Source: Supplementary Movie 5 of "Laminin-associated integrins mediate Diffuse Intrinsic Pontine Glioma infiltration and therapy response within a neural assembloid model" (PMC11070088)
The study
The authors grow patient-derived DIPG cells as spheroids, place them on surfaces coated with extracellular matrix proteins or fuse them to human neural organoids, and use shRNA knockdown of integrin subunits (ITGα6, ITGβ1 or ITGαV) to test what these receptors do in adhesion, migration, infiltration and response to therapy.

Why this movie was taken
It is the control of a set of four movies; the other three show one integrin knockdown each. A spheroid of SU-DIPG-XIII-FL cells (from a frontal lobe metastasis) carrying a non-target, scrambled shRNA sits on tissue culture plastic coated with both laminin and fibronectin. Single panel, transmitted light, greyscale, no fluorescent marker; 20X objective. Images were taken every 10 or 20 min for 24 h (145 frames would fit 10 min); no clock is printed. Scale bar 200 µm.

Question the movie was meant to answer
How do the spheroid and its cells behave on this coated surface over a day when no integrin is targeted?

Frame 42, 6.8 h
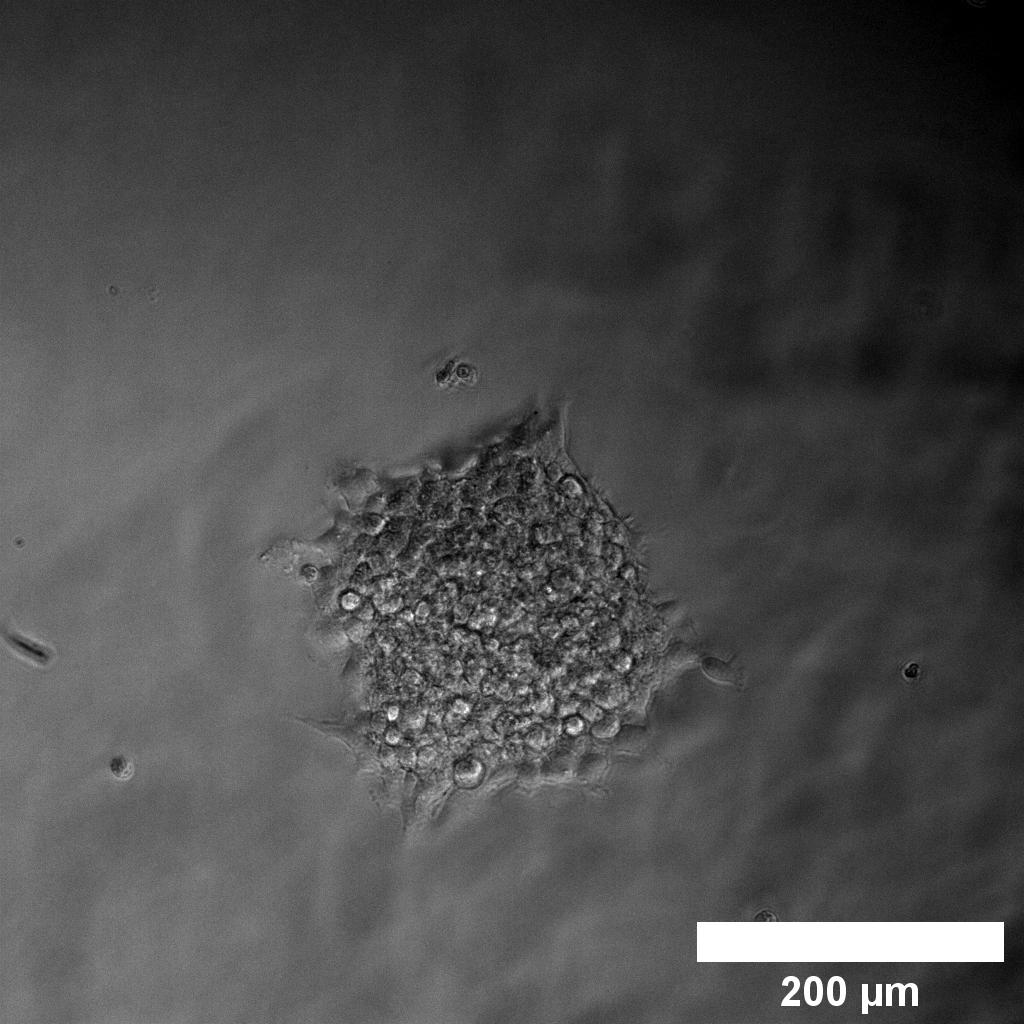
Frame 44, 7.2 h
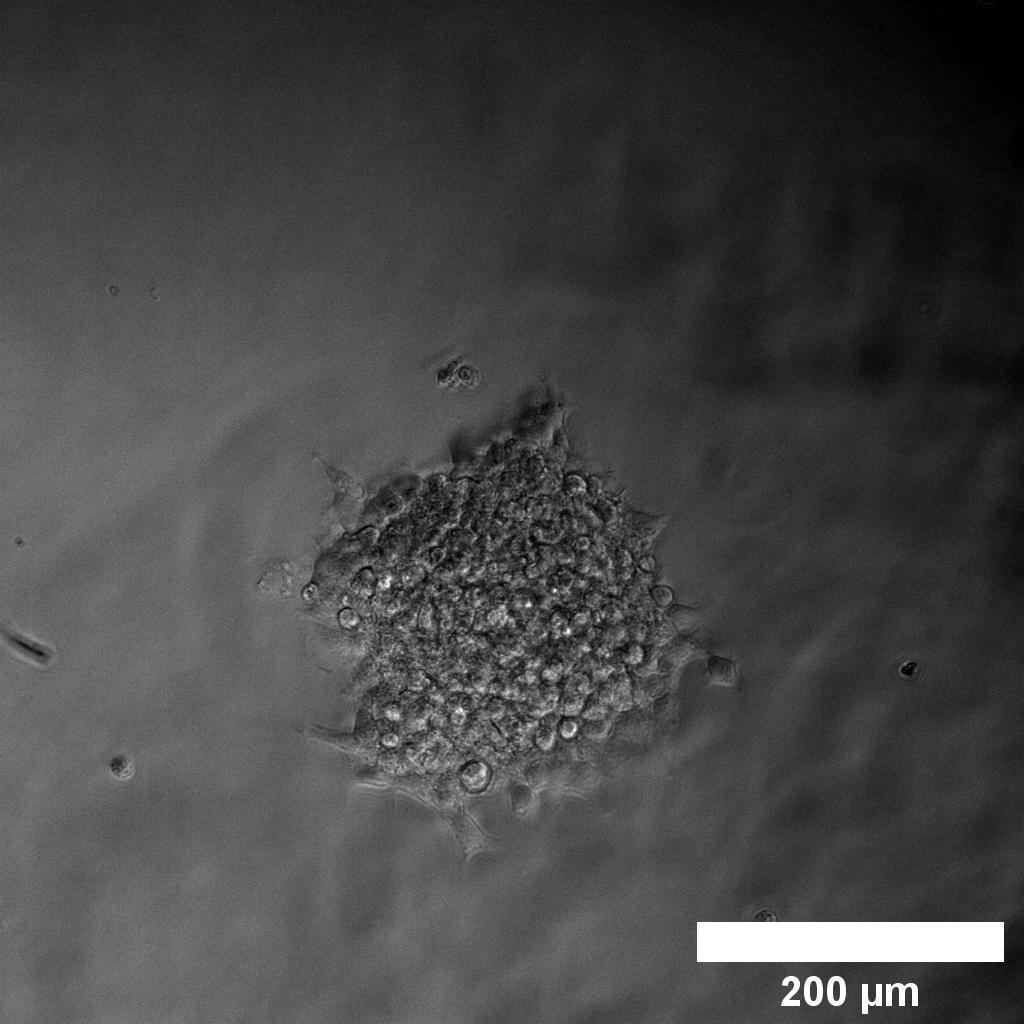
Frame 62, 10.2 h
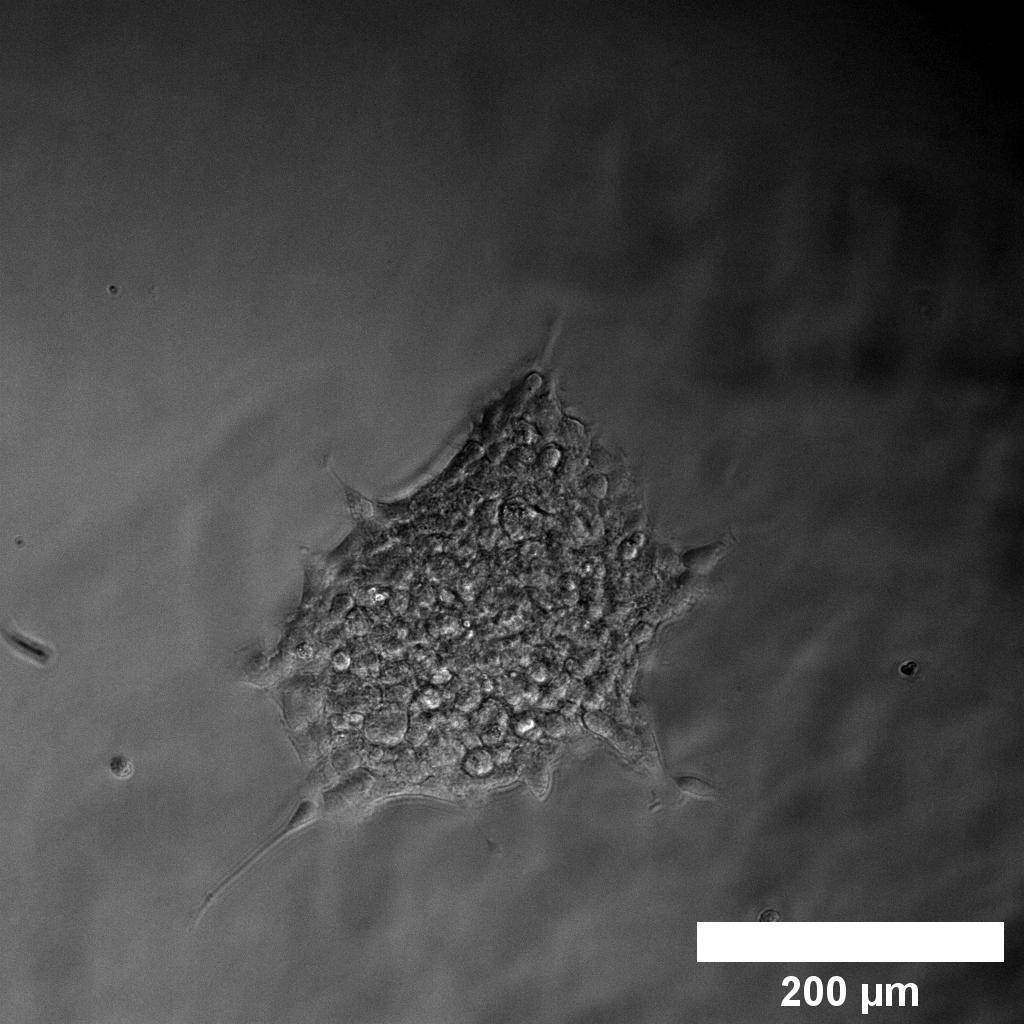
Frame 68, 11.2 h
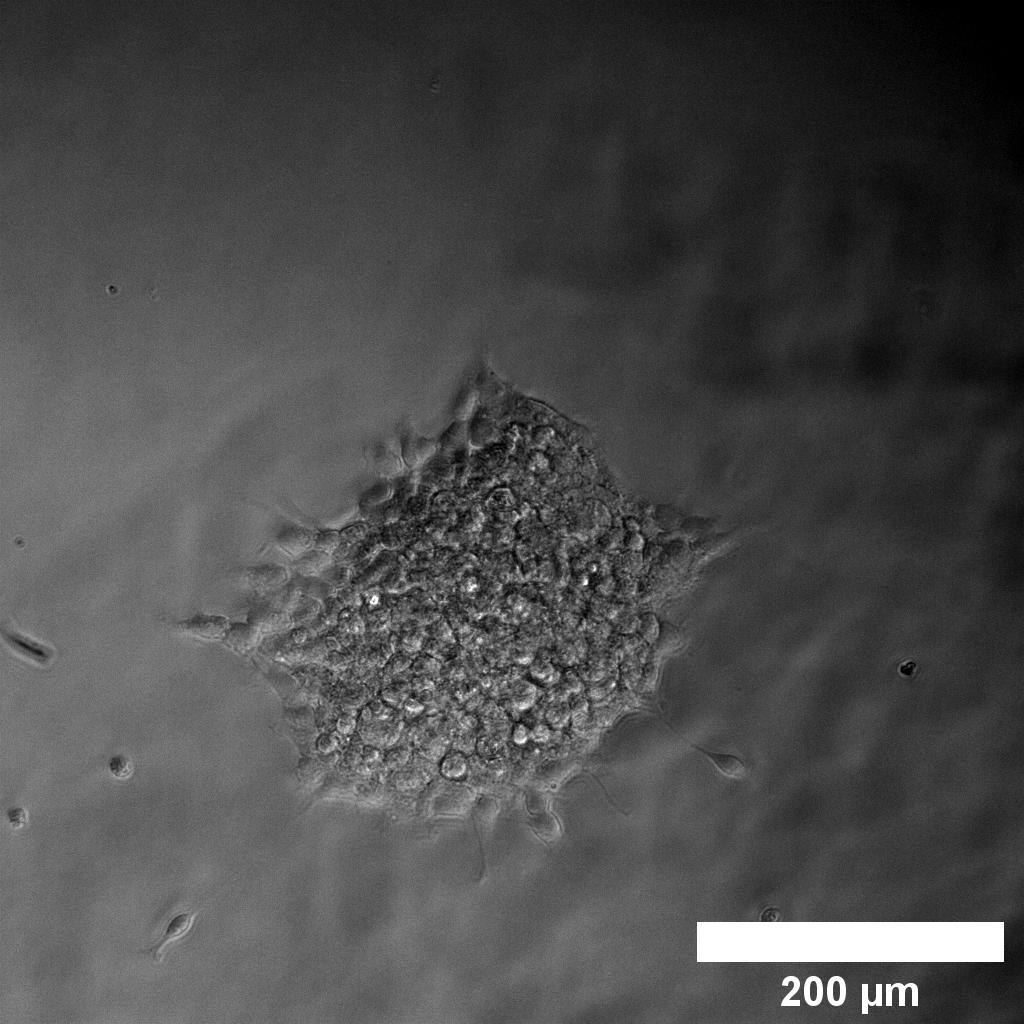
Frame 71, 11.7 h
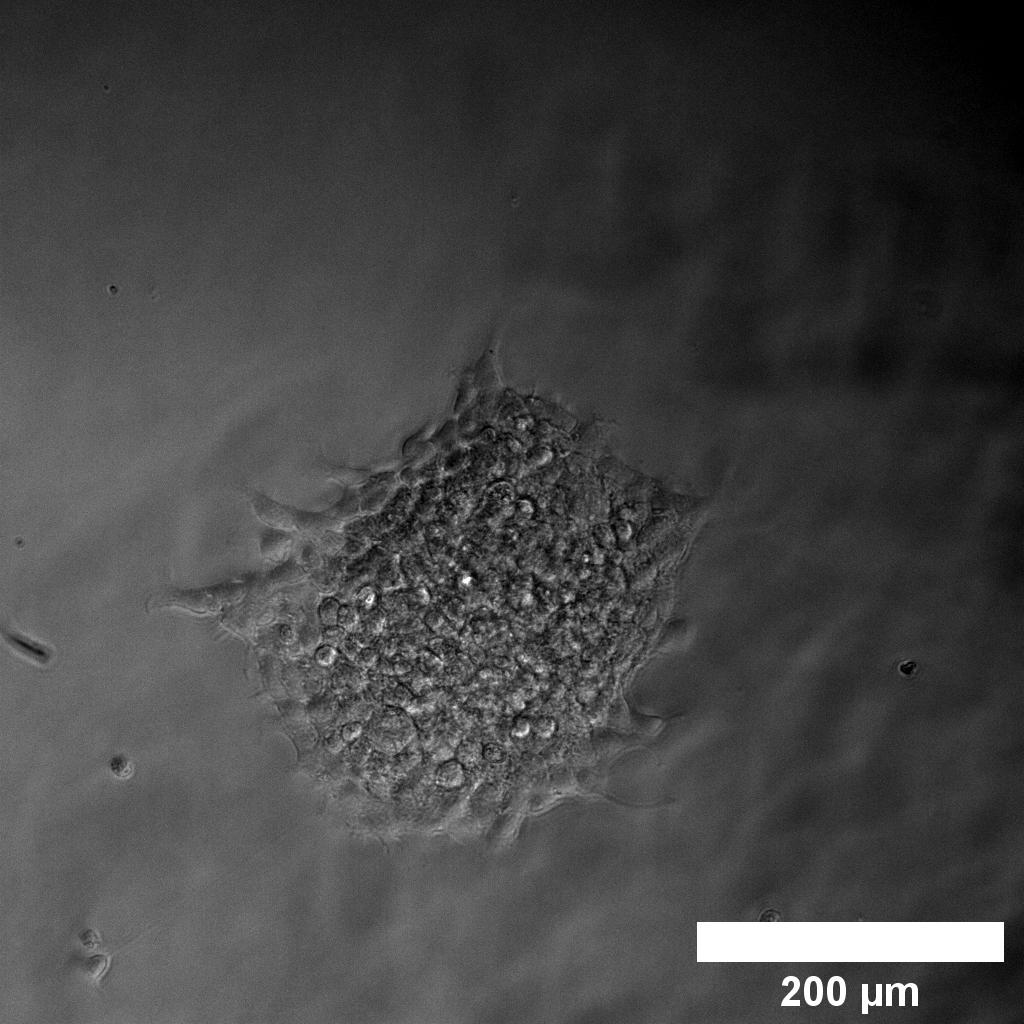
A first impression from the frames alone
The process forks at a stationary dark particle, and the chain appears to carry the particle off. A small dark particle lies still on the coating to the right of the spheroid from about 6.2 h. The lower-right process reaches it at about 14.8-15.0 h. The fork then forms at the particle, and the branch point stays there until about 17.0-17.2 h. The notes explained the fork as actin-driven probing and did not link it to the particle. When the leading soma passes through and turns into the upper branch, a similar dark dot appears about 60 µm further out beside the leader at 17.7 h. The original site is empty from 18.5 h. Inference: the particle may have acted as an obstacle or local anchor that split the growth tip and held it for over two hours, and was then gripped or engulfed and carried away. If so, branching and choice of path here depend on a chance landmark as well as on the coating. Coincidence in a single event is the main alternative.

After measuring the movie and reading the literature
Cell fork near debris likely coincidental; debris displaced
A brain-tumour cell's arm split before visibly reaching a speck of debris, as the same arm had already done far from any visible speck, and the speck began to move when the cell body later reached it.

A cell at the front of a chain leaving this DIPG spheroid sends a long thin process over the laminin-fibronectin surface. The first reader saw it fork at a dark particle, stay pinned there, and carry the particle off. The test that would settle cause, seeded beads with membrane labels, cannot be run here, and the other movies cannot test the fork.

The particle is real. It drifts in at frame 36, settles at 37, then lies still for about 11 h, within about 2 µm of its median position over frames 42-103.

The fork does not form at it. The tip fans out and splits at frames 88-89 with the branch point 40 µm short. The two arms then grow past on either side. The branch point is 35 µm away at frame 95 and 18 µm away at frame 103. The tips are not held: the upper one advances about 70 µm in 1.5 h. The same process had made a similar Y at frames 79-82, 139 µm from the particle, where none can be seen. So 1 of its 2 clear forks lay near the particle, and 0 of 3 other process-tip contacts with debris gave a lasting Y in the frames viewed. Going the other way, the arms straddle the particle, the branch point creeps towards it, and the arm that skims its rim is the one kept. Steering after contact, or contact by unseen filopodia, remains possible in this one event.

The second half holds as motion. When the leading cell body arrives at frame 104 the particle starts to move, and it is displaced about 60 µm by frame 107. The last step is away from the leader, and the particle is lost from view at 108. In this movie debris changed place with cells in 5 of 6 contacts that I followed; the sixth, a fixed dot, stayed put. These contacts were found by looking, not by a full census. Whether cells grip, push or engulf is untested.

I found no mention of either event in the source paper's text passages, Figs 1 and 2, or supplement legends. The Fig. S8 image was not opened. Nearest in print are spreading aggregates that clean particles and debris from their substrate, and interneurons that split the growth cone and move the nucleus in the selected direction. What is left is a further case of known behaviour: a fork that most likely formed on its own near a landmark, and loose debris displaced by passing cells.

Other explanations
Particle caused the fork as obstacle or anchor (about 7%). For: arms on both sides, upper arm bending round the rim at frames 91-92, branch point creeping towards it. Against: the split precedes visible contact, the same process forked without it, 0 of 3 other tip contacts forked. Unseen filopodia reaching it first cannot be ruled out.
Steering of one arm by the particle after an intrinsic split (about 6%). For: rim-skimming arm kept, 1 of 1. Against: one event; upper arm was also kept at the earlier fork.
Particle moved by medium flow, not cells (about 5%). For: it arrived by drift, other loose debris drifts without contact, last step is away from the leader. Against: about 11 h still, then motion in the frame of contact, first along the leader's path.
Engulfment as the way it was carried (about 10%, a sub-case of cell-driven motion). For: glioma cells can engulf cells (PMC11217441). Against: while visible, to frame 107, it looks sharp-edged and outside the soma. No label.
Stage drift or splice (under 1%): the fixed dot stays within 0.6 µm over frames 100-145.

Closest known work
Nearest: PMC5691206 (opened, passages): cell aggregates spreading on fibronectin take up microparticles and also clean the substrate of cell debris. Same: aggregate on a coated surface, leading cells remove debris. Differs: mouse sarcoma, spreading monolayer, 0.8-1 µm beads with uptake imaged; here single DIPG cells and a body with a dark core about 8 µm wide, moved but not shown taken up.
PMC7642122 (opened, passages): cortical interneurons repeatedly split the growth cone (1.83 splits per hour in controls) and move the nucleus in the selected direction. Differs: neurons, no debris.
PMC11217441 (opened, passages): glioblastoma cells engulf neutrophils after integrin adhesion. Differs: live immune cells, uptake shown.
PMC2195451 (abstract opening only): phagokinetic track assay.
Left as new: only that this cell line does both things in one movie, a further case of known behaviour.

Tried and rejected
Template on the left-edge debris for drift matched poorly (0.25-0.30) and was not used; the fixed dot was used instead.
Template for the particle after frame 107 fell to about 0.7, but it also fails at 104-106 where the particle is visible, so the loss after 107 is by eye only.
Fibronectin movie: a large body with its own processes meets a cell and later parts; probably a cell, not counted. Laminin: crowded, large ring out of focus. ITGα6 and ITGβ1 knockdown spheroids stay round and the ITGαV one rounds up again.
No fork rate is claimed, since forks and contacts were not counted exhaustively.
The lone cell with a body leaves view between sampled frames; a cluster seen at frames 112-120 may not be the same, so long carriage is not claimed.

